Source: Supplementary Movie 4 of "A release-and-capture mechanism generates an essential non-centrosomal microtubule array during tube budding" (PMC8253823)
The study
The authors examine how microtubules are organised in cells of the salivary gland placode, the patch of embryonic epithelium that buds inwards to form the gland tube, and test the roles of centrosomes, the severing enzyme Katanin and the microtubule minus-end-binding protein Patronin.

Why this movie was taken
It is one of a set of laser-cutting experiments. Placodal cells of a living early stage 11 embryo carry Jupiter-GFP (green, a microtubule-binding protein that labels microtubules) and Patronin-RFP (magenta). Between frames 2 and 3 a Ti-sapphire laser (800 nm) is focused on a microtubule bundle in the apical area to sever it. Other movies in the set show a control cut in epidermal cells, later placodal cells and a mitotic cell. Panels, judging from the colours: left, Jupiter-GFP; middle, Patronin-RFP; right, both combined. Frames are 1.13 s apart; the printed clock runs from 0.00 to 25.99 s. No scale is given, and the cut site is not marked in the two frames seen.

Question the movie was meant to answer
What happens to the microtubule and Patronin signals, if anything, after the cut, where and when?

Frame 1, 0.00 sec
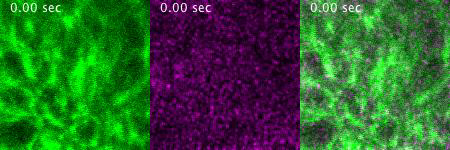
The placodal cells are in their resting, pre-cut state, with an apical microtubule network intact. This epithelium will soon constrict apically and bend inwards to form the gland tube. From other work, its microtubules lie largely along the apical surface early on and later turn to run apical to basal, supporting the actomyosin that drives constriction. Each microtubule has a dynamic plus end and a slower minus end; Patronin binds and protects free minus ends, such as those released when Katanin severs microtubules from centrosomes.

Here Jupiter-GFP marks thick straight or gently curved strands in varied directions, between darker regions with few microtubules. At this resolution each strand is probably a bundle, and cell borders cannot be assigned with confidence. Patronin-RFP is weak and grainy, with a few brighter specks barely above noise, so no clear minus-end cluster can be claimed yet.

The laser will sever a bundle after the next frame, making new plus and minus ends together. In other systems, a new plus end lacking its GTP-tubulin cap usually shrinks quickly, whereas a new minus end is often more stable. The test is whether Jupiter disappears at the cut, whether it returns, and whether Patronin gathers on the exposed ends.

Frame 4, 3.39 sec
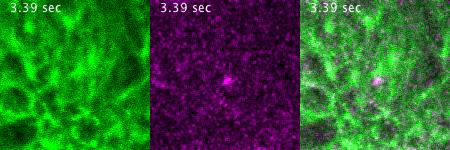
The laser has severed the central microtubule bundle: a gap opens in the Jupiter strand in the first frame after the cut (2.26 s), and a compact Patronin-RFP focus sits in that gap, against the end of the thick remaining stub. Jupiter at the site falls by about 40%, the strongest change in the field, while other bundles keep their layout. Patronin showed no clear cluster there before, and at 3.39 s the focus persists, slightly weaker. Across the gap, the thinner segment of the bundle also dims by 3.39 s, whereas the stub loses only its very tip.

The simplest reading is that severing exposed many minus ends together and Patronin bound them from the cytoplasm within about a second, shielding them from depolymerising. The dimming far segment would then carry the new, less stable plus ends, but polarity is not shown, and bleaching could account for part of the Jupiter loss. Intense 800 nm light can also leave autofluorescent damage in the red channel. In the companion control, a laser shot at a microtubule-free area of an epidermal cell leaves no such focus, so light alone is a less likely cause, though damage to a dense bundle is not excluded. A fainter second speck at 2.26 s did not last, so it is probably noise.

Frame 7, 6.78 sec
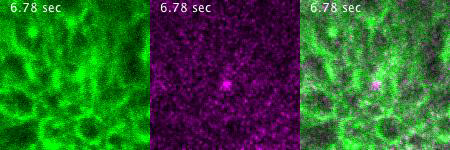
Patronin stays concentrated at the cut for more than four seconds after it first appeared, so this is not a passing flash from the laser. The focus is about as bright at 4.52–5.65 s as in the first frame after the cut, and the small dips at 3.39 and 6.78 s are close to noise. Binding therefore seems to have been essentially complete within about a second of severing, as if a limited number of exposed minus ends filled up at once.

The severed Jupiter strand reaches its lowest point and then begins to return. The gap and the thin segment beyond it are still dark at 4.52 s, while the thick stub keeps its end beside the Patronin focus without further retreat. By 6.78 s Jupiter has regained roughly half of its loss at the cut. New growth from a surviving end, neighbouring microtubules moving in, or fresh Jupiter replacing bleached protein could each refill the gap.

A stable stub beside a Patronin focus fits a capped minus end. The focus shifts slightly along with nearby structures, so this movement cannot distinguish bound protein from embedded laser damage. A parallel strand next to the cut also brightens, so a small change in focal plane probably adds to the Jupiter rise.

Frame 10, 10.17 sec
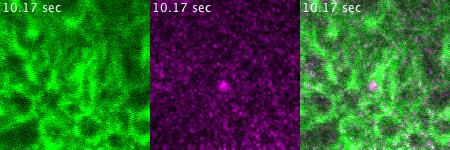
Microtubules are re-forming through the cut: the Jupiter strand now runs past the level of the Patronin focus, with about 80% of the lost signal back by 10.17 s. The gap fills from both ends, from the thick stub and from the far end of the severed segment, and its middle is the last part to recover. Regrowth at plus ends probably contributes, but exchange of bleached Jupiter would also restore signal along surviving microtubules. The parallel strand beside the cut brightens too, so the two strands now stand out as arms around a microtubule-poor gap, and a small focal change may add to the effect.

Patronin remains in a compact focus, now about 8 s after it first appeared and some 15–20% weaker than at the start. Its dip at 9.04 s and recovery by 10.17 s are likelier to be noise or focus than unbinding and rebinding. A second Patronin speck appears only at 9.04 s, so it is not evidence of another capped end.

The focus has begun to shift sideways off the line of the strand while nearby structures have not moved that way. Capped ends may be swinging away from the re-forming bundle, although the displacement is still less than the width of the focus.

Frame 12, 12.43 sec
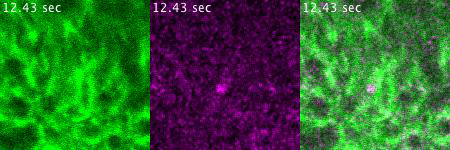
The severed bundle looks continuous again: Jupiter has refilled the gap and the thin segment beyond it by 12.43 s, about 10 s after the cut, to nearly the level seen before cutting. Repolymerisation through the site is a good reading, with Jupiter exchange or a slight focus change as possible contributors, because the uncut parallel strand has brightened as well.

Patronin is still concentrated in one compact focus, at about three quarters of its starting strength, so whatever the laser created there is long-lived. The focus now lies beside the refilled strand, roughly one focus-width off its line. It moves down along with uncut bundles, so the apical region is drifting, but those bundles do not share the sideways displacement. This would fit capped minus ends that have separated from the bundle, leaving newer microtubules to fill the old path. It could also mean that the re-formed strand follows a slightly different route past a laser scar.

Away from the cut, a short neighbouring strand loses its broad lower end and looks thinner and more slanted, while a faint strand becomes visible above it. Uncut microtubules may be growing, shrinking or sliding, though a small focus change could do the same. Nothing links this to the cut.

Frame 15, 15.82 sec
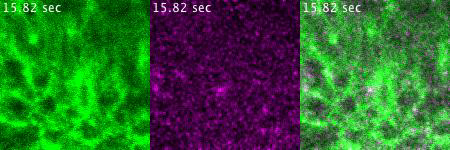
Patronin at the cut is weakening in a way that outlasts single-frame flicker. The focus drops below two thirds of its starting strength at 13.56 s, is only a faint patch at 14.69 s, and partly recovers by 15.82 s to a little over half. It stays about as compact as before, as far as its faintness allows, and remains beside the strand rather than on it. Jupiter-labelled bundles stay about equally sharp throughout, so a focus change explains this less well than it did the dip at 9.04 s.

Some Patronin may be dissociating, perhaps because free minus ends are being lost or taken back into the bundle. Bleaching of the red signal, whether Patronin-RFP or laser damage, could also dim the spot.

The Jupiter strand past the cut stays filled while Patronin falls, so the re-formed microtubules do not visibly depend on the focus beside them over these 3 s. The parallel strand and the microtubule-poor gap between the two persist, and the rest of the apical network keeps its layout.

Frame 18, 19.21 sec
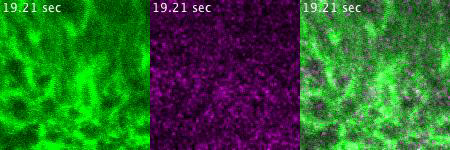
Patronin is holding at a reduced level beside the cut bundle, about half its starting strength at 16.95–18.08 s. At 19.21 s it dips to about a third, a broad haze barely above background; one noisy frame cannot show that the protein has left. The Jupiter bundles stay about as sharp, so a focus change is unlikely to explain the longer decline.

Some minus ends may have lost their Patronin while others keep it, or bleaching may be removing signal from a stable population. The apparent broadening of the weak focus is within noise, so it does not separate dispersing capped ends from a fading laser scar.

The Jupiter strand that refilled the cut remains continuous, and its far part is now brighter than before the cut, so microtubules there are being maintained without a strong Patronin focus. The upper part of the bundle looks more extended obliquely at 16.95–18.08 s, then less distinct, so sustained growth there is not shown.

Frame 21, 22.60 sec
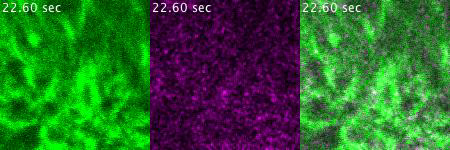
Patronin is still concentrated at the cut site about 20 s after it first appeared, at close to half its starting strength. The focus is compact at 20.34 s, broader at 21.47 s and small but distinct at 22.60 s, in almost the same place beside the central Jupiter bundle. Its level matches that at 16.95–18.08 s, so the haze at 19.21 s was probably noise rather than release and rebinding.

Some Patronin probably stays on, or exchanges at, minus ends that have not dispersed. A fixed, slowly bleaching scar would look similar, so persistence alone does not identify bound protein.

The Jupiter strand past the cut remains filled and bright, with no renewed gap and no further change that stands out from its surroundings. The severed path therefore seems to have reached a new steady state. A short strand farther away looks longer at 22.60 s, possibly from growth, but other strands sharpen in that frame too, so focus could explain it.

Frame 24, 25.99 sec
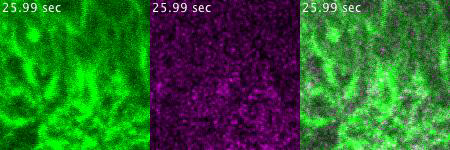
By the end of the movie, 24 s after the cut, Patronin is no longer held in a clear focus at the cut site. The signal is about a third of its starting strength: a weak patch at 23.73 s, barely separable from background at 24.86 s, and a broad, faint patch near the same place at 25.99 s. Some Patronin may remain on minus ends, so complete release is not shown. Bleaching, or a fading laser scar, would look similar. In the companion cut of a stage 12 placode, however, the focus keeps nearly all its strength for as long, so fading is not inevitable, provided the imaging conditions were alike.

The central Jupiter bundle persists beside the site as two nearly parallel arms, with the severed arm still continuous. An uncut short strand farther up fades over these frames while a neighbouring strand stays visible, so it probably depolymerised or slid out of the focal plane.

Overall, severing opened a gap, Patronin appeared in it within about a second, and the Jupiter strand returned over about 10 s while Patronin then declined. This fits rapid capping of new minus ends followed by microtubule regrowth, but does not prove that Patronin stabilised them.

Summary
In placodal cells, Jupiter-labelled microtubule bundles form an apical network that, from other work, supports the actomyosin driving constriction (PMC4064686). Patronin binds and protects free minus ends. Before the cut (0.00–1.13 s) the bundles were intact and Patronin-RFP showed no clear cluster. In the first frame after severing (2.26 s), a local gap had opened in the central bundle, with about 40% of its Jupiter signal lost, and a compact Patronin focus was present there. The segment beyond the gap dimmed until about 4.5 s, while the thick stub stayed. Jupiter then refilled the gap, mostly by 10–12 s. Patronin was at its maximum at once, stayed near it to about 8 s, fell to roughly half by 14–16 s and held there to 22.60 s, apart from a dip at 19.21 s. It was about a third, and barely visible, at the end. Its focus also came to lie beside the refilled strand. Rapid capping of new minus ends, then microtubule regrowth and partial release or bleaching of Patronin, is the likeliest explanation.

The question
The movie answers this partly. Both signals change at the cut within about 1.1 s of severing: Jupiter is lost locally and Patronin appears. Jupiter returns over the next 10 s; Patronin declines over some 24 s. In the companion control, a shot at a microtubule-free area gives no Patronin focus, whereas cuts through a stage 12 bundle and a mitotic spindle do. This favours recruitment to severed ends over a general effect of the laser, although autofluorescent damage to dense microtubules is not excluded. Jupiter loss and return could include bleaching and exchange, and a rise in the uncut parallel strand suggests some focal change. This movie cannot identify end polarity or show that Patronin stabilises the bundle.

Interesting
1. Only one persistent Patronin focus forms, against the stub that stays, while the segment across the gap dims. If most microtubules share one polarity, the stub would carry capped minus ends and the far segment shrinking plus ends. Confidence is low, because two close foci might merge and the far segment later recovers. Tracking EB1 comets before cutting would reveal polarity.

2. The gap fills from both ends within about 10 s, its middle last. Regrowth along the old path is the best guess; Jupiter exchange and focal drift are alternatives. Confidence is moderate that signal returns and low on the mechanism. EB1 imaging after the cut, fast z-stacks and low-power bleaching without cutting would separate them.

3. By about 12 s the Patronin focus sits roughly one focus-width to the side of the refilled strand, a shift that neighbouring bundles do not share. Capped ends may have detached from the bundle, or the new strand may take another route. The focus then fades here but barely fades in the stage 12 cut, perhaps because minus ends there are held more stably. Confidence is low, with one cut of each kind and possibly different imaging settings. Repeated cuts, FRAP of the focus, and cuts in embryos without Patronin-RFP or depleted of Patronin would test this.

